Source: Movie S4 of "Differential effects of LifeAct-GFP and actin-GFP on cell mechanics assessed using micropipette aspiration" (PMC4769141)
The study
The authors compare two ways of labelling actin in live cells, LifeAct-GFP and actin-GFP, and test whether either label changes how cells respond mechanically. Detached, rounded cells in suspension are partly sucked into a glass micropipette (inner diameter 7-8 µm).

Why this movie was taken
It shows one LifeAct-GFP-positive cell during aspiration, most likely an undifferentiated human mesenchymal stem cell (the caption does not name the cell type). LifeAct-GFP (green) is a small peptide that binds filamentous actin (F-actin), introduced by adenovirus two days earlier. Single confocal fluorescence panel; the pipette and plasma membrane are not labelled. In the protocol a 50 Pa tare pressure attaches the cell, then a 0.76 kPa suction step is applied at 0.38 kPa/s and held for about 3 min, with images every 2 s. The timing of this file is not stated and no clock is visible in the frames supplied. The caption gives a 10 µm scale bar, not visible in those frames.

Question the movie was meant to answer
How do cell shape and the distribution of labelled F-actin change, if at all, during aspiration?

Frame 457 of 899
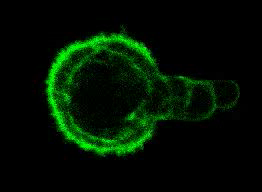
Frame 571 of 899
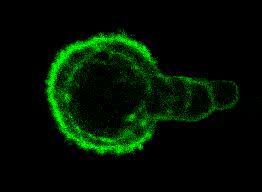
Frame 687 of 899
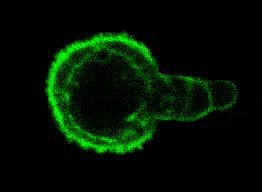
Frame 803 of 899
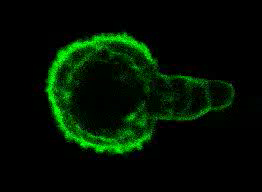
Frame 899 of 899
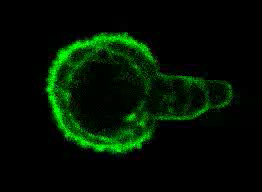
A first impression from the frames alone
Shortening is confined to the first lobe; the oldest arc stays put and the second lobe is carried back without shortening. Seen: the front of the oldest arc keeps nearly the same place while the partition creeps toward it, so the segment between them loses roughly a quarter of its length by eye. The second lobe's end moves back less than the partition, so that lobe keeps or slightly gains length. Inference: the shortening engine is probably the strengthening side cortex of the first lobe, with the newest lobe towed behind it. A simple fall in suction should also shorten the youngest, thinnest lobe, so this pattern favours local contraction more than the notes do. Uneven segment stiffness or passive recoil remains possible.

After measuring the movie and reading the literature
Older bleb shortens, carrying a newer bleb back
In a cell held in a suction pipette, the first membrane bubble that regrew an actin skin slowly shortened against the pull and carried a newer bubble back with it, while the old actin layer left at its base stayed in place and faded.

No pressure record, myosin marker or inhibitor exists for these movies, so the force behind what follows is untested. The complete pattern is seen in one cell of three.

When suction tears the membrane from its actin cortex, a bleb balloons into the pipette and leaves the old cortex behind as a stranded arc. Here a first lobe formed, grew a new actin skin, then budded a second lobe from its end wall. The first reader claimed that later only the first lobe shortens.

Measurement supports this on balance. The file holds about 90 real images. From frame 457 the arc stays within about half a pixel of 188-189. The wall between the lobes creeps back 0.17 px per image, and the segment between them falls from about 25 to 18 px, or 28%. The second lobe's end falls by a similar 7 px, leaving no net length change (-0.007 +/- 0.007 px per image). The cell's rear barely moves.

Several results go against the stronger reading. Retraction begins about 200 frames earlier, as the second lobe is about to appear. The second lobe brightens too, so strengthening is not unique to the first. It also gains about 1 px and loses it near the end. Its early tip is cut off at x = 240. The arc loses about two thirds of its signal, as an abandoned cortex would.

The other two LifeAct cells were measured in the same way. In M3, two older walls retreat at about 0.2 px per image while newer fronts advance, which argues against a simple loss of suction there. One young M3 lobe is carried back at constant length for 20 images and then shortens. In M5 only 2 of 6 walls retract, and no lobe is carried. So wall retraction occurs in 3 of 3 cells, carrying in 2 of 3, and the still arc in 1 of 3. Delays before shortening differ, so a strict age order is not shown.

The best reading is local bleb maturation and retraction, with a younger lobe attached to the moving wall. Contraction is likely; passive recoil and membrane recovery remain open.

The source paper describes repeated blebbing and new cortex, not retraction, and Figs 1-4 do not plot it. The parent phenomenon is in print: PMC4769095 classes aspirated blebs by retraction, and PMC4255193 reports late shortening in 8-10% of cells. What is left as new is the lobe-by-lobe accounting.

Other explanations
1) Falling suction, about 10-15%. For: pressure is unrecorded and M4's late retreat is steady. Against: M4's partition retracts while lobe 2 inflates; M3 shows retreat and advance in one cell. A slow late fall in M4 alone is not excluded.
2) Passive recoil or membrane recovery as cortex polymerises, without contraction, about 25% as a main or contributing cause. For: nothing here separates it from contraction. Against, weakly: speed does not decay (0.13-0.18 px/image over about 130 s).
3) Contents or membrane passing from lobe 1 to lobe 2, about 10% as a contributor. For: overlap with lobe 2 growth. Against: lobe 1 keeps shortening after lobe 2 stops lengthening.
4) Drift, focus or compression, about 5%. Against: rear cortex and arc are steady and uncut rows agree. The cut-off accounts for about 1 px of early lobe-2 uncertainty.

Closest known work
Nearest: PMC4769095 (opened): LifeAct chondrocytes in a pipette classed as one bleb without retraction, one bleb with retraction, or multiple blebs; cortex reforms; reduced retraction linked to slower actin remodelling. Same: bleb retraction during aspiration with cortex regrowth. Left as new: lobe-by-lobe lengths in a bleb chain; its multi-blebbing cells were left out of the actin remodelling analysis.
PMC4255193 (opened): same laboratory; 8-10% of hMSCs and differentiated cells lose aspirated length at 120-180 s; new cortex reforms in hMSC blebs. Differs: whole length only.
PMC4632591 (opened): model of reformed cortex retracting with membrane shrinkage. Differs: single blebs.
PMC3439462 (opened): actin-GFP chondrocytes, leading-edge cortex breakdown and reassembly. Differs: no segment retraction in the passages read.
PMC2064524 and PMC2242777 could not be opened and are not used as tests.

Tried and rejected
Drift and focus change: rejected, rear cortex and arc steady. Clipping at x = 240 as the whole cause: rejected, uncut rows agree. M3 also has a hard edge at 240 in late images, so its late front plateau near 239 is not used; the earlier advance is below that edge. A Gaussian track in rows 84-88 hit a limit and was discarded. Onset at frame 457: rejected. Strengthening unique to lobe 1: rejected. My first statement that carrying back occurs in 0 of 2 other movies: corrected to 1 of 2 after tracking both walls of M3 lobe A. Strict age order with a fixed delay: not supported; delays differ and 4 of 6 M5 walls stay put.

